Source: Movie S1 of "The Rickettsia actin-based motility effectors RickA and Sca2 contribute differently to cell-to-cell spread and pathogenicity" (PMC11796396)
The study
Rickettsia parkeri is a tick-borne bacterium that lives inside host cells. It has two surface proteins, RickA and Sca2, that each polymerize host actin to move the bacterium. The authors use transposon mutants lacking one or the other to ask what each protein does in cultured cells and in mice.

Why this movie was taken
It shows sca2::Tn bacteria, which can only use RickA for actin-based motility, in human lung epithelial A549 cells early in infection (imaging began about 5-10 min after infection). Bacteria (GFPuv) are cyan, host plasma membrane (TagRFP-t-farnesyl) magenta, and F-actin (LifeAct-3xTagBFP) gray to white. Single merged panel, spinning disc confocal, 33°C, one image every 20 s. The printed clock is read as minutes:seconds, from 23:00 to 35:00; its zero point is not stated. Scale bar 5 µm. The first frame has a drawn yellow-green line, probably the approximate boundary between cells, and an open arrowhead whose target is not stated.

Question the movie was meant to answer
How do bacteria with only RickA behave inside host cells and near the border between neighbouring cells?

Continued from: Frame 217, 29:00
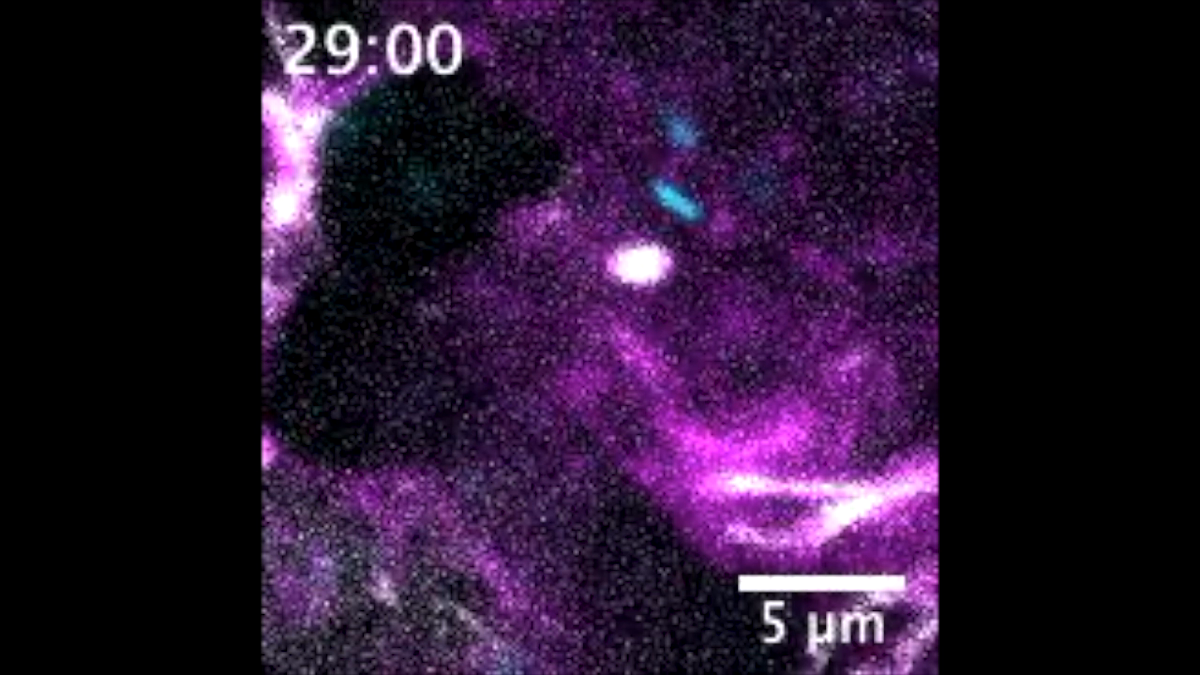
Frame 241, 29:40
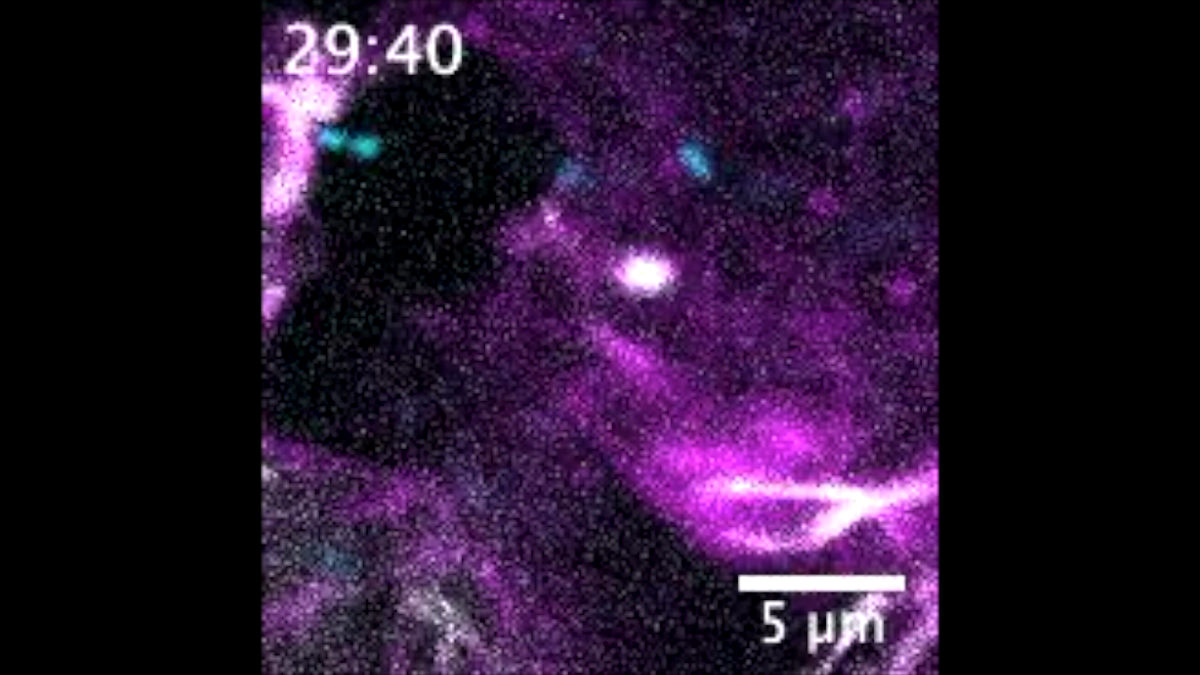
The RickA-driven run remains spent. Its compact actin- and membrane-rich body creeps only about 0.3 µm, staying roughly 2 µm from its old base with no resolved neck. It shrinks slightly but stays bright, so its actin is still either maintained or trapped. The membrane strand at the base dims, then sharpens again, so the fading I described was probably partly a focus effect.

The activity is now in the dark space, where a two-lobed bacterium, either dividing or an end-to-end pair, comes into focus beside the actin-rich cell edge. Within the next 20 s it shifts about 1.2 µm and swings by roughly 50°, ending with one pole against that edge. Such turning without a tail suggests tumbling in fluid, perhaps held by one pole at the end. No new F-actin focus marks the contact, so adhesion or invasion is not yet shown.

The rod beside the body is gone by 29:20, as expected if it was loose and carried by flow. The rod above it drifts under 1 µm, still tailless.

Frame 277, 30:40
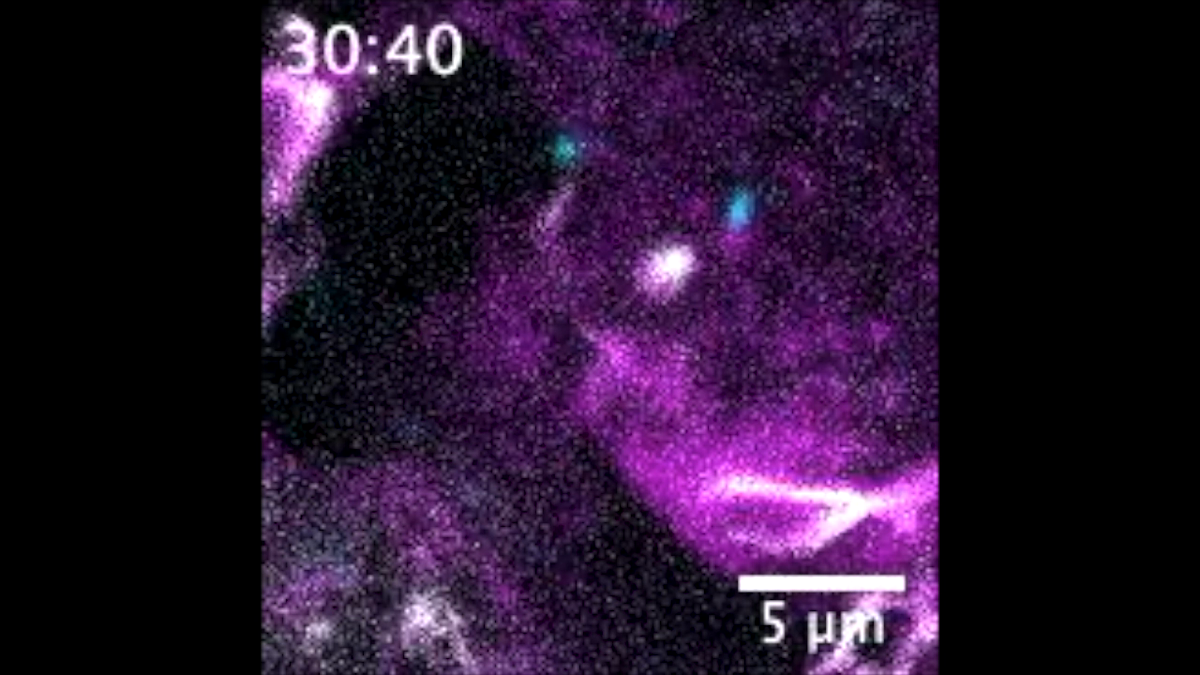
The compact remnant of the RickA-driven run is drifting away from its old base. It rotates and moves about 0.8 µm over the minute, widening the separation from roughly 2 to 3 µm. That argues against a taut tether, although a slack neck or a pinched-off body both still fit. In the last image alone, its F-actin signal drops by about 15% and is strongest on the side facing away from the base, leaving the near side relatively membrane-rich, while total membrane signal does not fall. Some filament loss is possible, but a turn or slight focus change of the body would look the same.

The tailless rod nearby turns repeatedly, shifting about 1.7 µm in one 20 s step but only 0.3-0.4 µm in the others. A membrane-rich spot lies at its pole by 30:40 without an actin tail, so passive jostling explains this better than RickA-driven propulsion.

The two-lobed bacterium has left the actin-rich edge by 30:00, so that contact was not lasting adhesion; GFP keeps appearing elsewhere in the dark space, as expected of floating bacteria. On the space's opposite margin, where the second bright patch stood early on, host actin and membrane now form a thin strand, and a bacterium appears beside its tip at 30:40.

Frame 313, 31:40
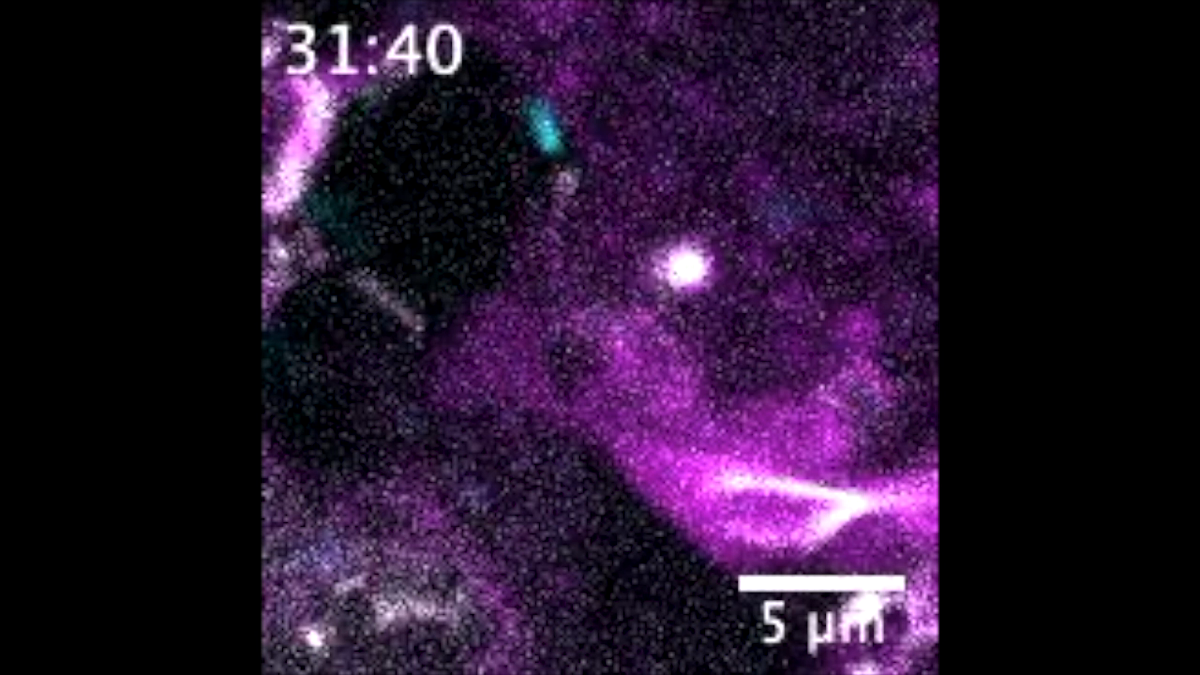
The remnant of the RickA-driven run has not dispersed. Its F-actin signal recovers by 31:00 and stays bright with the membrane marker as it rounds up, so the earlier dip was brief and more likely a focus or orientation change than lasting disassembly. It moves only about 0.5 µm, with no new tail or resolved neck. Compact actin in collapsed membrane, tethered or pinched off, still fits.

The nearby rod fades in and out, and its membrane-rich spot switches sides by 31:20. The pair may be turning together, which would suggest membrane attached to the bacterium, but no actin tail propels it.

The host cells are remodelling: a thin actin- and membrane-containing strand appears across the dark space and reaches nearly 3 µm by 31:40, probably a cell edge or fold extending or entering focus. At the dark space's opposite margin, over 5 µm from the tail's old base, a bacterium touches the tip of the other thin strand at 31:00 and is gone at 31:20, then a rod lies just beyond it at 31:40. The actin spot at that tip persists without the bacterium, so recruitment is not shown.

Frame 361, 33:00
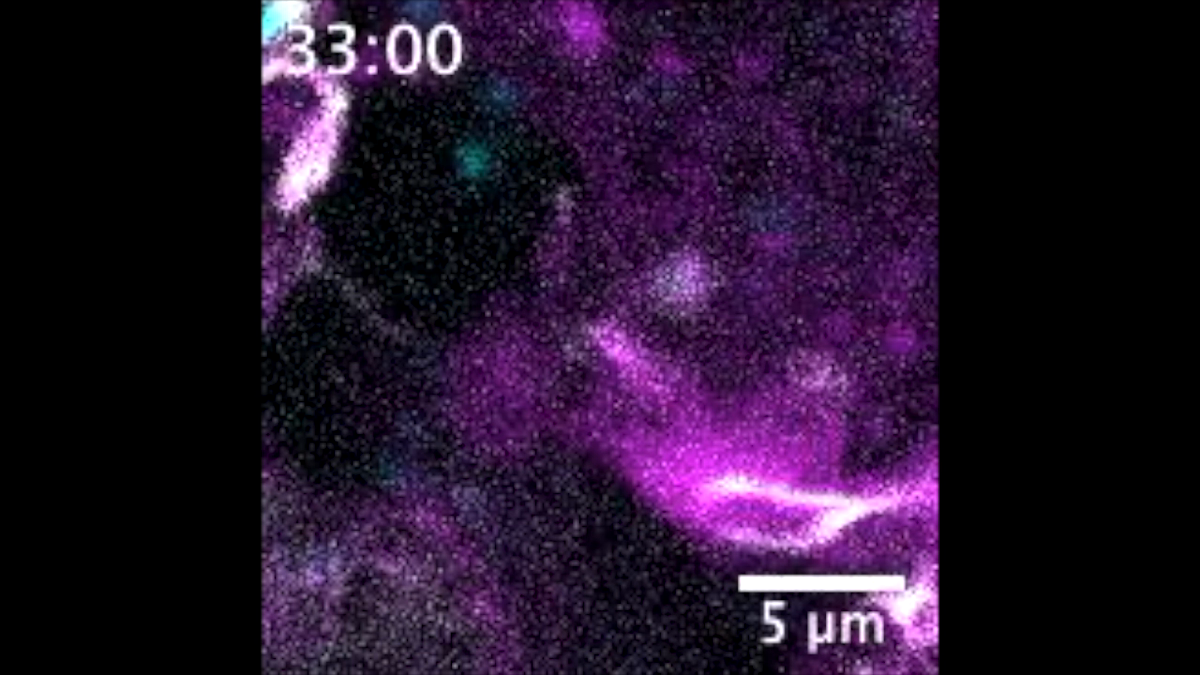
The remnant of the RickA-driven run is fading, with no sign of a restarted push. Its compact actin- and membrane-rich body stays bright through 32:20, dims sharply by 32:40 and is a broad haze by 33:00, having moved only about 0.4 µm. The broadening suggests it is leaving focus, although filament disassembly or membrane unfolding could contribute. As label falls at 32:40, a slight GFP-like tint emerges that other actin- and membrane-rich structures lack, modestly supporting the bacterium's inferred presence inside. The body remains nearly 3 µm from the tail's old base with no resolved neck, so tethered and pinched-off bodies both remain possible.

The membrane-rich strand at that old base had blurred by 31:40 and now sharpens again, 2-3 µm long and still standing at the border. It may be a fold of donor membrane coming back into focus, or host edges drawing together there.

Across the dark space, the rod by the second strand's tip has left by 32:20, so its contact was transient. At the far upper edge, strong GFP appears at 32:40 against actin- and membrane-rich signal and is still there 20 s later, possibly adhesion or invasion, but recruitment is not shown.

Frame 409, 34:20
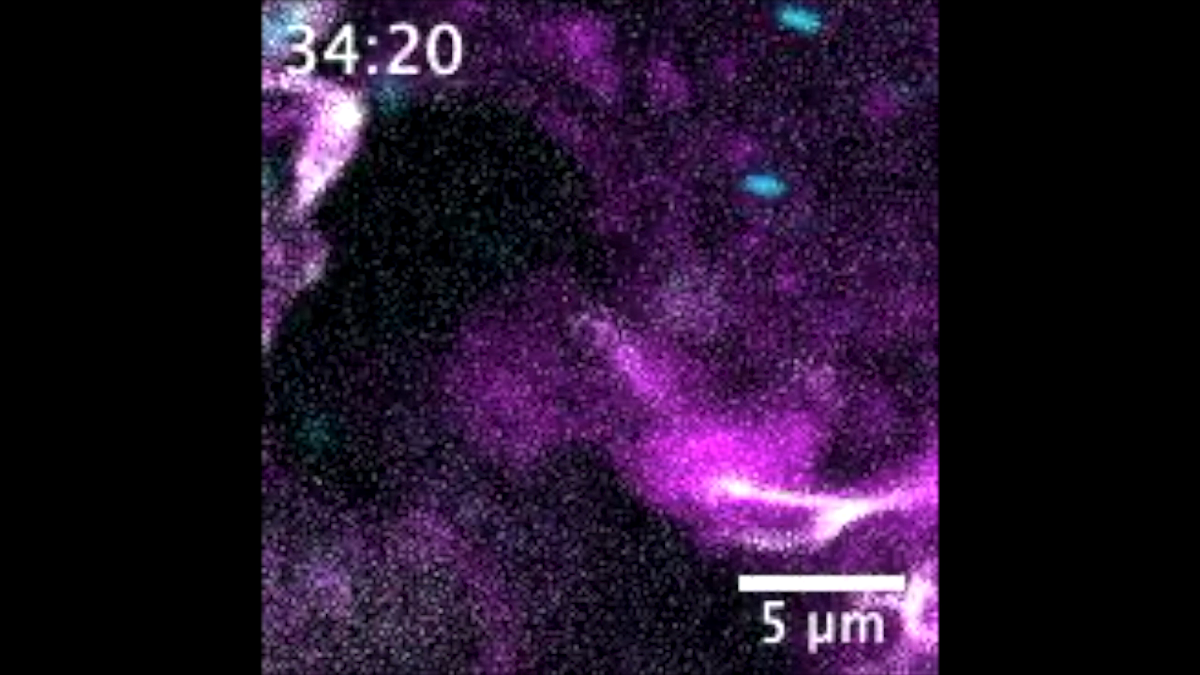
The remnant of the RickA-driven run keeps fading without restarting, so what became of its bacterium stays hidden. The actin- and membrane-containing haze holds through 33:40, then weakens steadily, to roughly half its 33:00 brightness by 34:20, shifting less than 1 µm. The weak GFP-like tint fades with it. Filament disassembly and departure from focus both fit; no rod or neck emerges, and the haze keeps about 2.5-3 µm from the old base, so whether it was pinched off remains unresolved.

Two tailless rods sharpen in the upper cell's area at 34:00, probably from fainter GFP already there. The nearer one then swings by nearly 80° while moving about 0.5 µm; the other mainly tilts. Turning nearly on the spot without F-actin suggests thermal or fluid jostling, in cytosol or outside the cell.

The strand between the dark spaces shortens by 33:40 and is gone by 34:20, joining them, while the nearby actin-rich edge broadens. A retracting fold between connected gaps is likely, but the simultaneous sharpening of bacteria means a focus shift may contribute. The bacterium against the far upper edge stays there throughout, a longer contact than any of the earlier ones.

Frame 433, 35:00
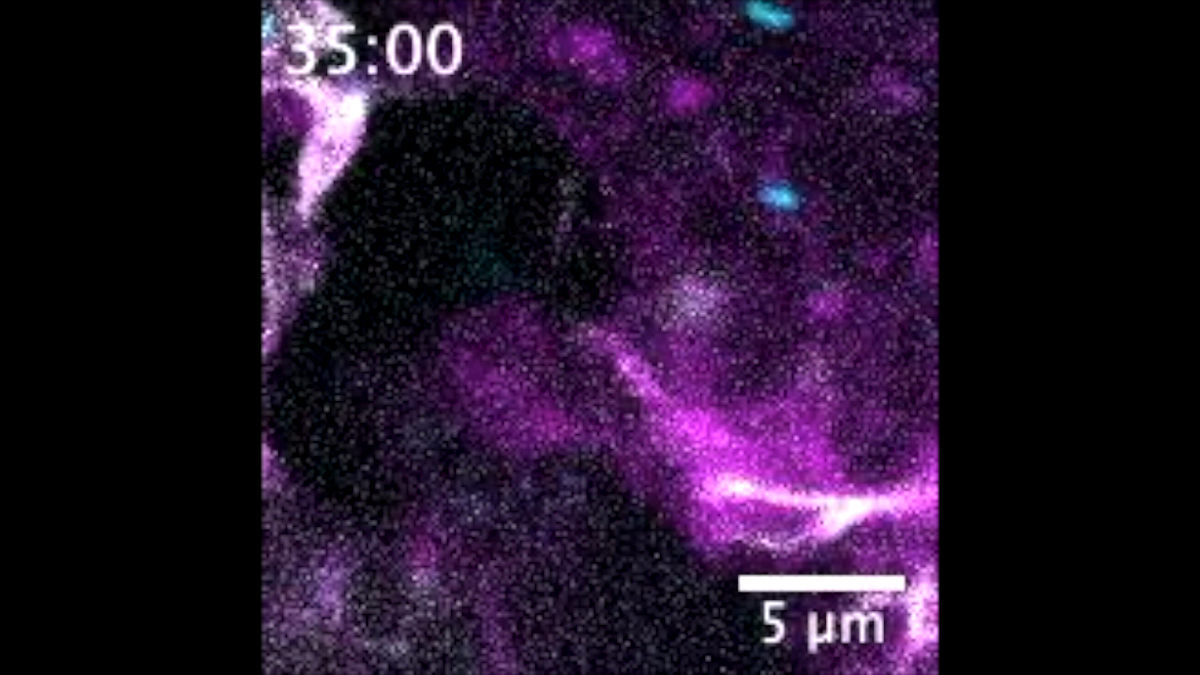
The RickA-driven run leaves its outcome open: its remnant lingers as a small haze on the neighbour's side of the drawn border, but no rod, tail or renewed push emerges. Its F-actin and membrane signals strengthen and tighten by 35:00, back near their 33:00 level, so the fading was probably partly a loss of focus. Compact actin therefore seems to outlast the push by several minutes, whether in a slack protrusion or in a pinched-off body taken up by the neighbour.

The two rods in the upper cell's area move in opposite directions, about 1.0 and 0.6 µm over 40 s, without tails, which fits jostling better than propulsion. Bacteria appear beside the actin-rich edge at 34:40 and are gone 20 s later, again like floating cells rather than attached ones. The one at the far upper edge has instead stayed for over two minutes, so it may be adhering or entering there.

At the border, the membrane-rich strand of the old base narrows and sharpens as host edges rearrange or shift in focus. Overall, RickA alone appears to have powered one brief, curved run that probably pushed membrane into the neighbour's area and then collapsed to a compact body there; the movie shows neither its return to the donor nor a bacterium released into the neighbour.

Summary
Host actin can serve as a motor for *Rickettsia parkeri*. Without Sca2, the bacteria probably depend on RickA, known from other work to activate Arp2/3 and to drive early motility (PMC5964526). At 23:00 the visible rods lack tails, while F-actin and membrane are concentrated beside the drawn border. A bacterium appears at that site by 24:20 and then moves into the neighbour's territory, reaching about 5-7 µm/min at 24:40-25:40. By 25:40 it trails a curved, membrane-rich tail about 7 µm long, probably pushing a protrusion. The run peaks at 26:00, reverses by 26:20 as tail F-actin falls by about half, and collapses by 27:40 into a compact F-actin- and membrane-rich body. That body stays on the neighbour's side of the border, drifts farther from its old base by 30:40 and dims from 32:40, leaving a haze at 35:00. Retraction into a slack tether and uptake both remain possible. Other rods jostle without tails, and some probably float outside cells. Host edges remodel, and a small dark compartment beside the border closes or leaves focus between about 25:00 and 28:40.

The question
The movie answers partly. It clearly shows that a bacterium lacking Sca2 can move on actin early in infection and travel from the border into the neighbour's area (24:40-26:00). Membrane marker along the tail and around the rod (26:20) supports a protrusion. Transfer is unresolved. The compact body at 28:20, its drift from the base by 30:40 and its position 1.5-2 µm across the drawn border fit a pinched-off, engulfed protrusion, and a weak GFP-like tint at 32:40-33:40 suggests that the bacterium is inside. A thin neck could be missed, however, and no free bacterium emerges by 35:00. The bacterium's position before 24:20, the approximate border, drawn only at 23:00, and a single run limit generalisation; without RickA-deficient controls, RickA's role is inferred.

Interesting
First, the tail is membrane-rich and long for RickA motility, then collapses within about a minute and a half. Membrane tension may pull back a protrusion once actin push fails. In Shigella, however, collapse of the actin in the protrusion neck is a normal step toward a vacuole in the neighbour, though some such bodies retract (PMC12165337); whether Rickettsia does the same is a guess. I am moderately confident in the collapse, not in its cause. Different membrane markers in donor and recipient, volumetric imaging and altered membrane tension would test this.

Second, the compact body keeps bright F-actin for about five minutes (27:40-32:20). It could be an engulfed protrusion with trapped or renewing actin, or a crumpled tether. Persistence is fairly certain, identity is not. Photobleaching LifeAct, Arp2/3 inhibition after collapse and correlative electron microscopy could separate these.

Third, only one visible bacterium makes a clear tail, beginning at an actin-rich border site. Local host actin might favour RickA activity, or the others may be extracellular or lack active RickA. Confidence is low with one event. Staining bacteria before and after permeabilisation, imaging RickA and Arp2/3, and mapping many start sites would test this.

